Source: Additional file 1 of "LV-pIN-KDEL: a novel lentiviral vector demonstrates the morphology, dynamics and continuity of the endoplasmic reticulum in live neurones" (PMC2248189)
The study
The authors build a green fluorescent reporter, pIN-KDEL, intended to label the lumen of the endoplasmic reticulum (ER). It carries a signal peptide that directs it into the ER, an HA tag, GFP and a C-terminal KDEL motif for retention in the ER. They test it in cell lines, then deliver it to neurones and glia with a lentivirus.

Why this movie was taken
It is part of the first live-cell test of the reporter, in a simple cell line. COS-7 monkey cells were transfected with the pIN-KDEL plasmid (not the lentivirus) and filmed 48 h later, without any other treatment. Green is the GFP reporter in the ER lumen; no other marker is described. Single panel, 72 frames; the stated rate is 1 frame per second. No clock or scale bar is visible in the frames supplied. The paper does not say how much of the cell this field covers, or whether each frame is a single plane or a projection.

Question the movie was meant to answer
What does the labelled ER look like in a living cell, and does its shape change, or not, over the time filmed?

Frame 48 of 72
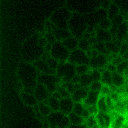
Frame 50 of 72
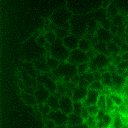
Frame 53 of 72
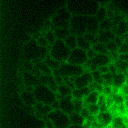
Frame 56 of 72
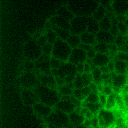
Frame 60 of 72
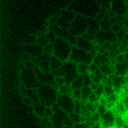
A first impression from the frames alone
One junction stays almost in place for about 20 s while the meshes around it change shape. Seen: after the ring closes, a compact bright node stays at nearly the same site in frames 47-60. It is drawn into a short strand at about frames 62-65 and is compact again by frame 67, while the attached walls and meshes change repeatedly. Known from other work: three-way junctions often slide, and some are stabilised or tethered to other structures. Inference: this node may be held by a microtubule, an organelle or a plasma-membrane contact, or stabilised by a junction protein, and its stretch and recovery suggest elastic loading. Its brightness could be a small triangular sheet or pooled lumen. Balanced tension from three tubules could also keep it in place without an anchor.

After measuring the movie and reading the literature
One long-lived junction in a shifting ER network
In one living monkey cell, one bright meeting point of ER tubes stays within about a tenth of a micrometre for roughly 14 frames and then shifts slightly; it is among the steadiest of 92 junction-like tracks in the movie, but a few others are about as steady and nothing shows that it is anchored.

The cause of this junction's steadiness cannot be tested here: the movie carries no second marker, and the one mechanical test available failed its own check. What can be tested is whether the junction really stays, and whether that is unusual.

It does stay. The ER at the edge of this COS-7 cell is a lattice that remodels from frame to frame, yet one bright three-armed node is followed automatically from frame 42 to 72, and without a break under the strictest rule from 42 to 61. In frames 47-60 it wanders 0.61 px rms, about 0.06 um on the scale inferred from Fig. 4. Drift, saturation, repeated frames and chance linking do not explain this. A motionless copy of the node planted in the movie gives 0.51 px, and one creeping at 0.1 px per frame gives 0.68, so fixed and slowly drifting cannot be separated.

The stretch is real too: the node is drawn out in frames 62-64 and round at 67, but it is drawn out again at 69-70, and it sits 1-1.5 px lower from frame 63 onward. The 2 px step at 61-62 coincides with a new tubule nearby. A shift after a change of partners fits better than elastic recoil.

Is it special? Against 91 other junction-like tracks none has a smaller frame-to-frame displacement, but 27 of 91 move less over 6 frames. If only the quiet frames 47-60 are used, 3 of 91 do. Over 14-frame and 20-frame stretches 1 of 21 and 1 of 10 are steadier. It is in the steady tail of a continuous distribution, and was chosen after the fact.

Evidence pointing the other way is that its arms look uneven in frames 48-60, and published COS-7 mobility (PMC11494354) would then predict about 2 px of travel, more than was seen. But the same measure hardly predicts motion at other junctions (r 0.10-0.14). A tether stays possible at about 20%.

Neither of the two other movies resolves a lattice, so this is one node in one cell. The source paper reports fast remodelling and ring opening and closing but, in the passages read, follows no junction. That some junctions are more stable, through lunapark, or can be pinned, is already reported or modelled. Most likely this is an ordinary long-lived three-way junction: a sound observation with low novelty.

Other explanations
(a) Transient tether, about 20%. For: lowest short-lag MSD; mean arm pull in frames 47-60 is 0.54 up and 0.33 right, which with the published COS-7 mobility (0.03 um/s, PMC11494354) predicts 2.1 px up and 1.3 px right over 13 s, against 1.2 px up and 0.2 px left observed, most of it in the last step. Against: arm pull hardly predicts movement of other junctions (r=0.10 at lag 1; r=0.14, n=315, for three-arm frames over 4 frames), so the test has no shown power; the site later shifts.
(b) Junction protein such as lunapark, about 12%, overlapping with the main reading: known in general, unlabelled here.
(c) Balanced tension alone: neither supported nor excluded. Arms look uneven in 48-60 and nearer a Y in 46-47 and 66.
(d) A succession of crossings: about 5% for 47-61 (strict track unbroken), about 20% across 61-62, where a 2 px step coincides with a new tubule.
(e) Elastic loading and recoil: not supported. Shape rounds at 67 but is drawn out again at 69-70, and position does not return.
(f) Fixed camera or compression artefact: rejected; it moves and carries connected tubules.

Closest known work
Nearest opened: PMC11494354 (passages), COS-7 ER as an active liquid network, with junction mobility 0.03 um/s and modelled semi-persistent pinning; it also cites plant ER points persistent over minutes. Same: COS-7, junctions of limited mobility. Differs: population model. Left as new: only one unlabelled example tracked in a 2008 movie. 
PMC6588657 (passages): says, citing Chen 2015 and Wang 2016, that lunapark-enriched junctions are more stable in mammalian cells; Chen 2015 itself not read. 
PMC5021524 (passages): lunapark moves into junctional sheets after fusion. 
PMC4033215 (passages): persistency mapping and putative anchor sites in plants. 
PMC8355327 (passages): junction geometry and tubule dynamics in Vero and MRC5 cells. 
PMC10432226 (passages): COS-7 ER network heterogeneity and a minimal network model; no tracked static node in the passages read.

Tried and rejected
Drift: small. Chance linking: shuffled control. Brightness giving false steadiness: noise adds only 0.08-0.19 px, but the planted-node control shows a larger floor of about 0.5 px from the moving background. Force-balance test: too weak in two versions. Elastic recoil: no positional return. Restricting the comparison to junction-like tracks did not change the ranking. Chen 2015 was not found in three searches.

